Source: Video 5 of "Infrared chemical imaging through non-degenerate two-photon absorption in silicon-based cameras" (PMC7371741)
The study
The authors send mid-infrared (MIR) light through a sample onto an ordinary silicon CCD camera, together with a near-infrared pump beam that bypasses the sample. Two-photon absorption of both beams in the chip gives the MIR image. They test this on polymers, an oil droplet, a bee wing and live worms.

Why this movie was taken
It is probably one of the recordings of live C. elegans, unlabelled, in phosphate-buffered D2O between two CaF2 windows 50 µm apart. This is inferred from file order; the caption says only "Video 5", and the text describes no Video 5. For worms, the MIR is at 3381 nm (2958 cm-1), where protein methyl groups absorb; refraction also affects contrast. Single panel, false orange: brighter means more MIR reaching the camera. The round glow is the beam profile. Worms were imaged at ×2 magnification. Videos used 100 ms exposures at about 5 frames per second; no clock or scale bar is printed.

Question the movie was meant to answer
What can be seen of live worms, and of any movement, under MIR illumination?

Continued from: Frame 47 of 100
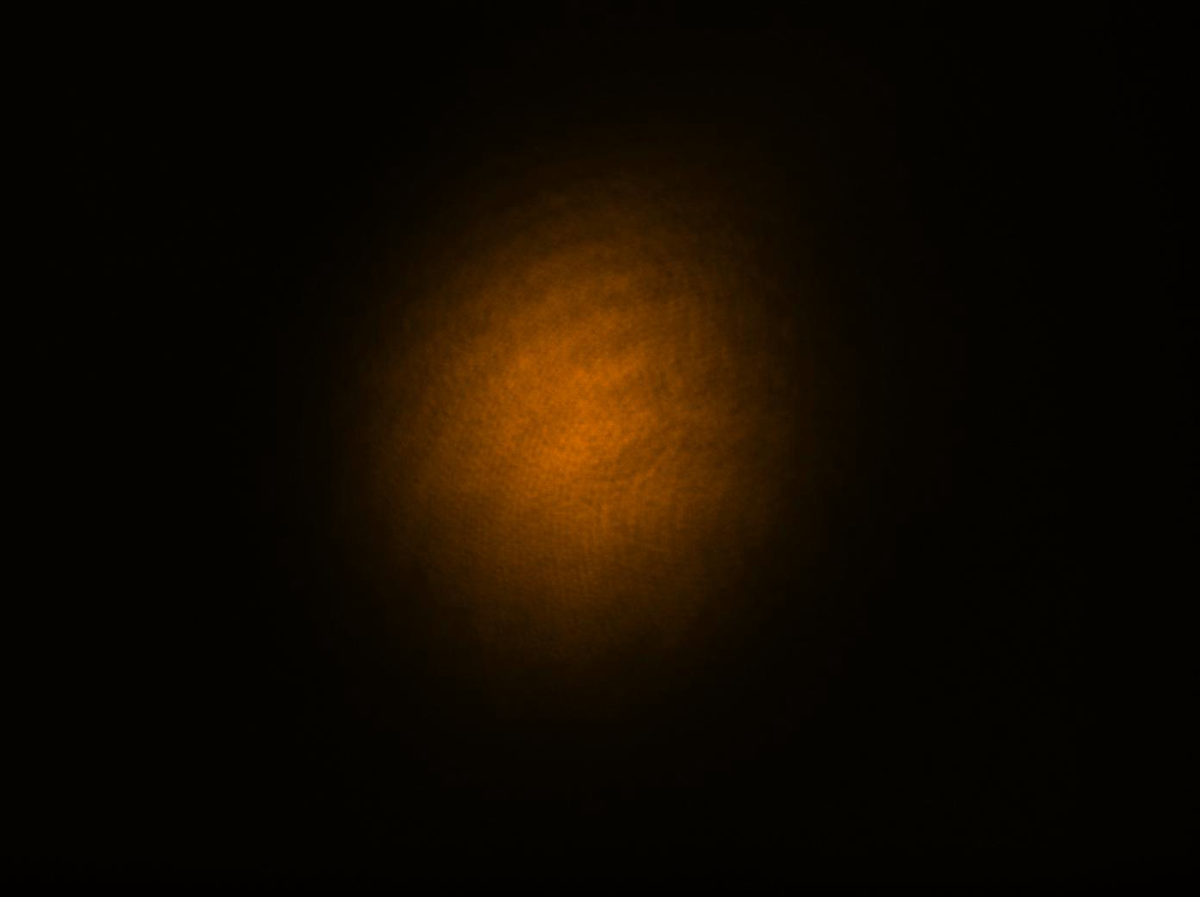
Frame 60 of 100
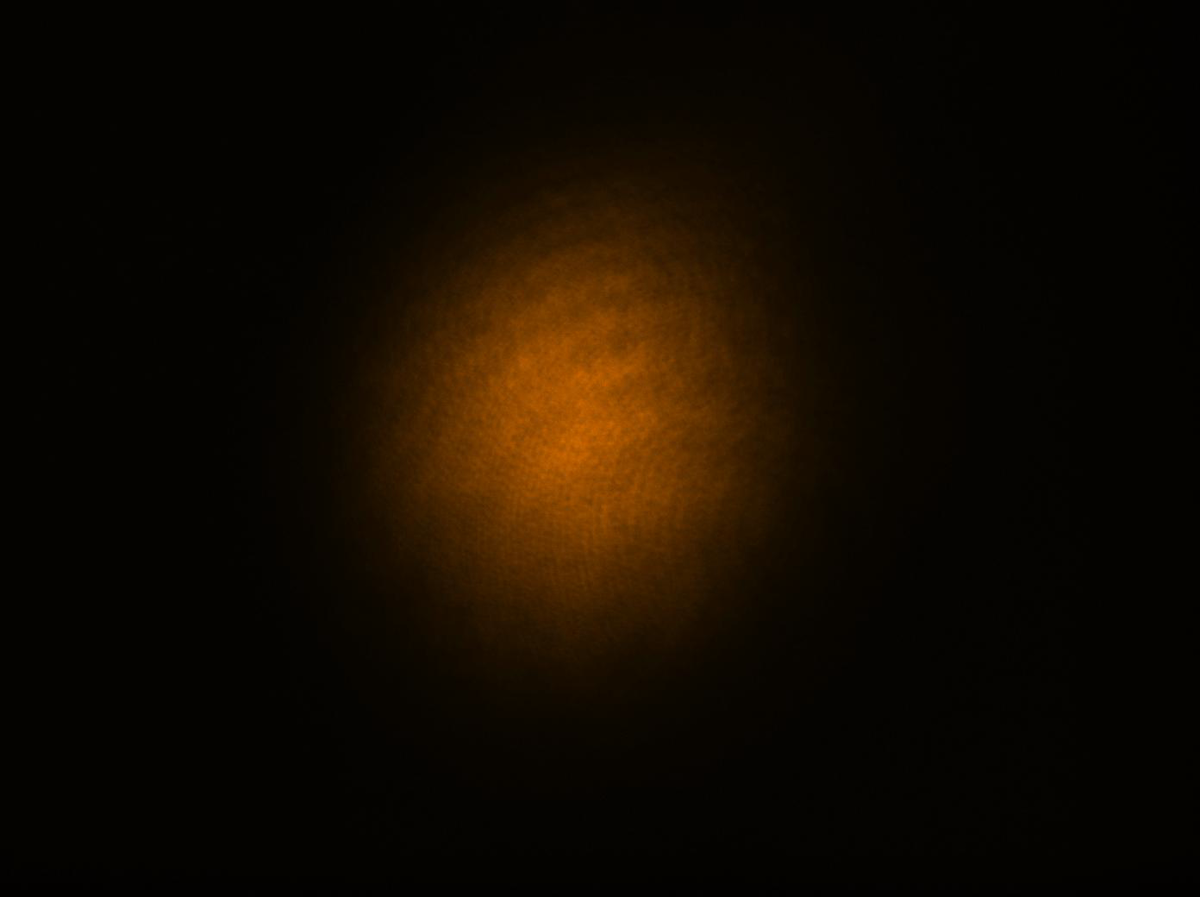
The worm swims on across the beam toward its far dim margin, sending further bends back along its body. Over about 2.6 s the rear bend runs off the trailing end, leaving a nearly straight body hooked only at its leading end. The next opposite bend passes back along it, and the trailing end then hooks deeply, so that by the last steps the worm is curved into a C.

Between successive bends of the same sign at the leading end about 3 s pass, or roughly a third of a cycle per second. That is much slower than free swimming, as mechanical load from the narrow gap could explain. By the last steps the leading end lies in the dim margin, where little light is left to show it. The fading edges mean that the worm is moving out of the bright area, not that it has settled.

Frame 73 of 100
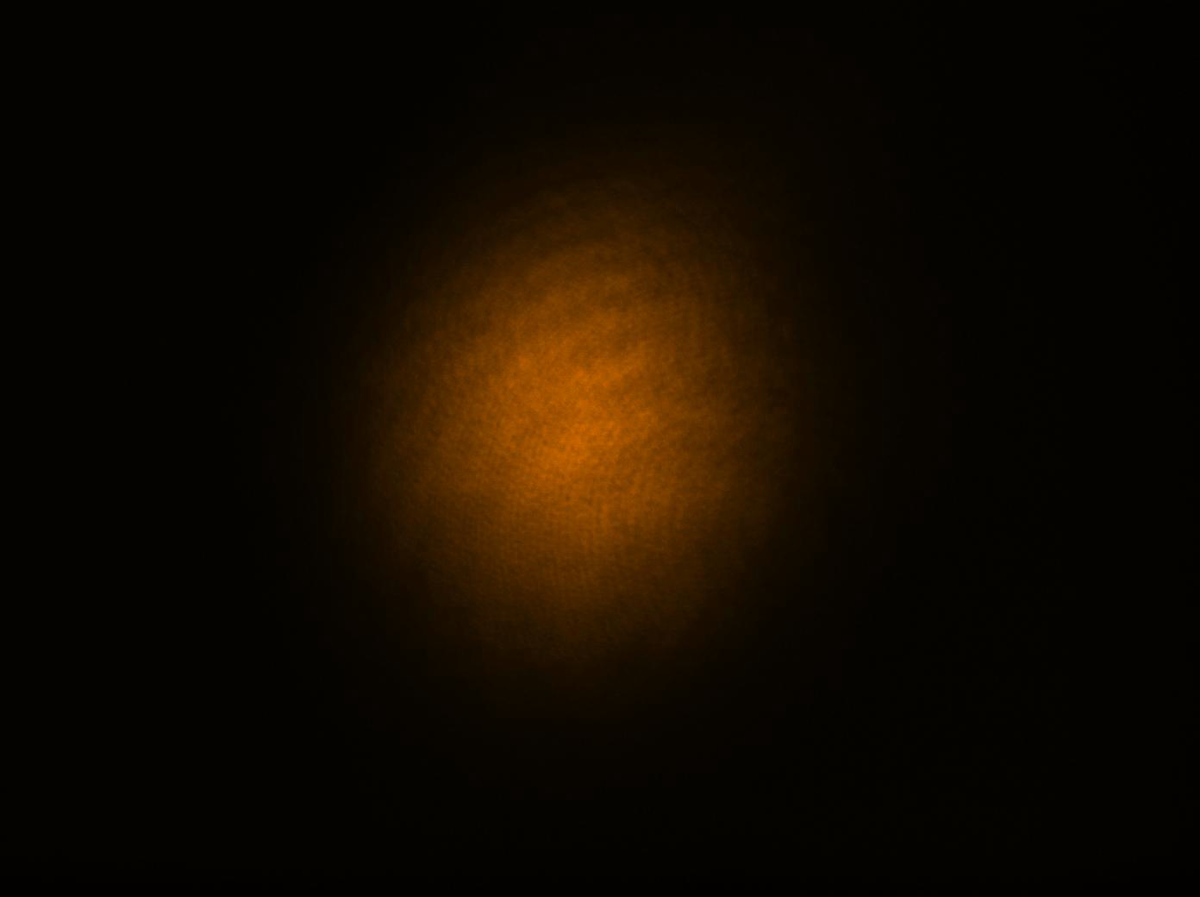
The worm winds into a spiral near the dim margin, then opens again and moves out of the bright area. Over about 2.6 s its trailing end first curls inward until the body makes more than one turn of a C. It then uncurls to a broad arc, and by the last steps only the trailing part still shows, with the leading part lost in the dark rim. Muscle on one side has probably shortened along most of the body and then relaxed.

The central area has gone quiet because the worm has left it, not because it has stopped. The dim patch and small bright projection there keep their places, so they belong to the beam, the windows or the particle left behind.

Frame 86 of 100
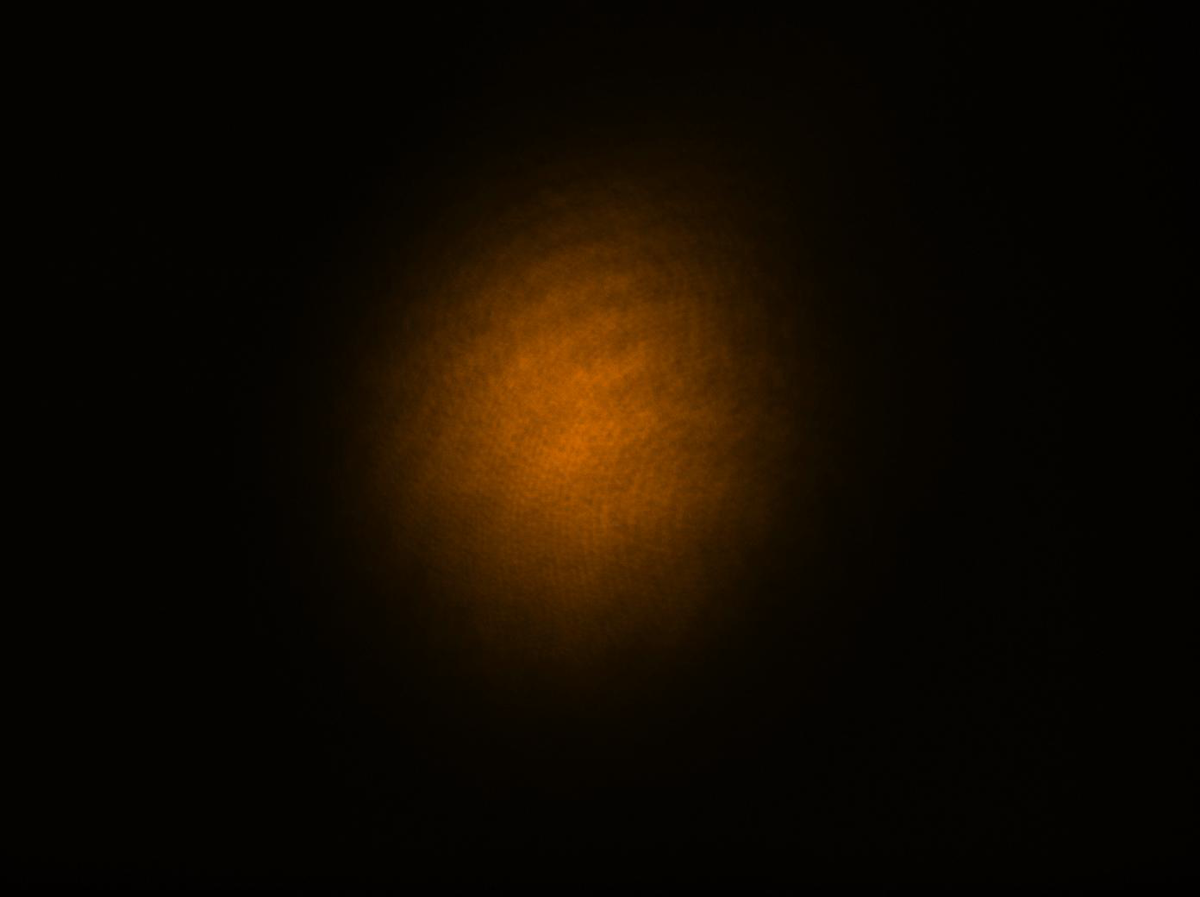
The worm slips out of the lit area, its trailing part still bending at the rim. Over the first 1.4 s or so that part is hooked, then straight and oblique, then turned another way, so the animal is still moving. It becomes too faint to follow by about the last half second, when almost no light reaches it.

Within the bright area nothing changes beyond flicker, and the mottling and small bright projection stay put. Active bending right up to the margin suggests that the worm swam out by its own muscle, and drift alone would not reshape it like this. Its condition can be judged only as active.

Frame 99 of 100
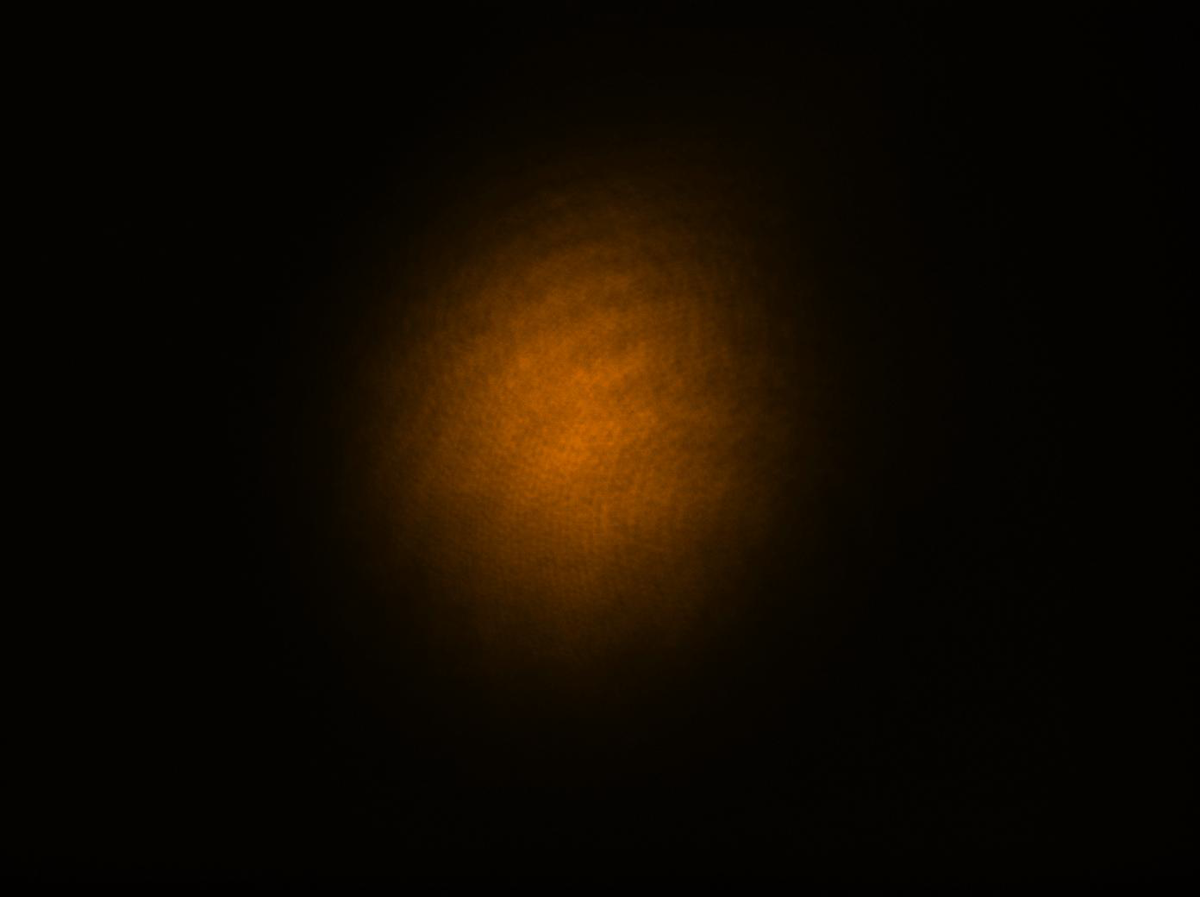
No worm shows in the lit part of the gap, and nothing in the bright area changes beyond flicker for about 2.6 s. The mottling, dim patch and small bright projection hold their places, so they belong to the beam, windows and debris. In the paper's Video 4, which holds the same exposures with stronger contrast, the trailing end is still swinging in the dim margin, so the worm has left the light but has not stopped.

Over the whole movie, a complete worm crossed the beam. It slid in nearly straight, sent slow deep bends toward its leading end, coiled, and after about 7.8 s sent them the other way and swam off. Bends on alternating sides, travelling along one body, show muscle-driven undulation at about one cycle in 3 to 5 s. Head and tail cannot be told apart, so which phase was the reversal is open.

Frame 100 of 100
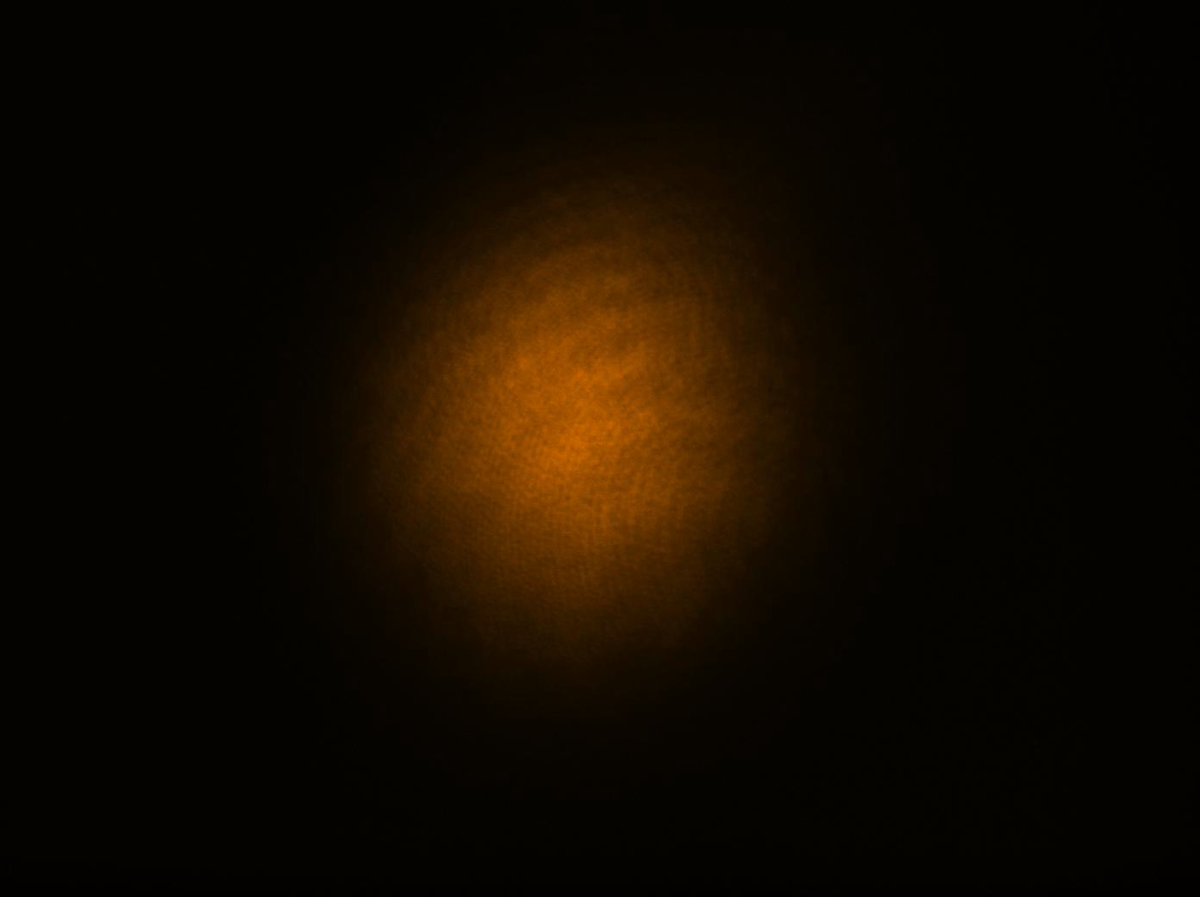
No worm shows in the lit part of the gap, and nothing changes over this last step of about 0.2 s beyond the flicker between neighbouring frames. The mottling and the dim patch keep their places, so the movie ends on the empty background left when the worm swam into the margin.

One step this short adds little: at the worm's slow rate it is less than a tenth of a cycle. In the higher-contrast Video 4 of the same exposures, a trace of the body still lies in the dim rim, so the animal is unseen here because almost no light reaches it. The reading stays as it was: a live, active worm crossed the beam, and its sex, stage and health remain undetermined.

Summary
A live worm, *C. elegans* according to the study, crosses the beam. It moves by shortening body-wall muscle on one side while relaxing the other, which bends a pressurised tube inside a collagen cuticle. The body dims the glow by only about 5%, and its edges are up to about 10% brighter, so by eye only scraps of edge are seen. Once the steady glow is allowed for, the whole outline can be followed.

Times assume 5 frames per second. The worm slides in nearly straight (0–1 s). From about 1.4 to 7 s deep bends travel from its trailing end toward its leading end, while that end makes little headway. The trailing end loops tightly to one side (about 4–5 s), then to the other (6–7 s), and the body coils (7.2–7.6 s). At about 7.8 s the leading end flicks out, the wave reverses, and the worm swims off leading end first. It coils again near the margin (about 12–13 s) and is last visible at about 16–17 s.

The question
MIR illumination shows the worm's whole outline, its posture and its movement, although the contrast is low here. The clearest stretches are frames 8–20 (an S-shaped wave), 20–27 (a loop turning into a hairpin), 28–34 (the trailing end switching side), 37–40 (a coil and a flick), 41–58 (the reversed wave and forward progress) and 60–70 (a coil opening).

Bends of alternating sign travelling along one body show active undulation. One cycle takes about 3 to 5 s, so 5 frames per second is ample for this worm, although too few for a free swimmer at about 2 cycles per second. Head, tail, stage and internal organs cannot be named. The later loss of the worm is departure: in Video 4 its trailing end is still moving in the dim margin at the end.

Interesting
First, the bending wave reversed at about 7.8 s. In other worms tail-to-head waves accompany reversals [PMC5780044], so one of the two phases is probably backward movement. Confidence that the wave reversed is high; which phase was backward is unknown. Imaging worms with a labelled pharynx, and worms with the A-type or B-type motor neurons silenced, would tell.

Second, the bends were slow and very deep. Mechanical resistance lowers bending frequency [PMC4277086], so the narrow gap is a likely cause, but D2O, stress or a turning bout could contribute. Confidence is moderate. Comparing gap depths, and D2O with water under visible light, would separate these.

Third, Video 4 holds the same exposures, mirror-flipped, with the body about 50% darker than its surroundings instead of about 5%. Video 5 is probably the recording before a constant background, perhaps from the pump, was removed. Confidence is high that they are the same exposures and moderate about the cause. The dark body could be methyl absorption or scattering; tuning the MIR off the methyl band would separate them.

Fourth, the coil and change of wave direction could be ordinary turning or avoidance of MIR heating. An infrared pulse to the head makes worms reverse and then turn [PMC5030097]. Confidence in avoidance is very low. Shuttering the MIR across many worms, with temperature measured and thermosensory *tax-4* mutants compared, would test it.

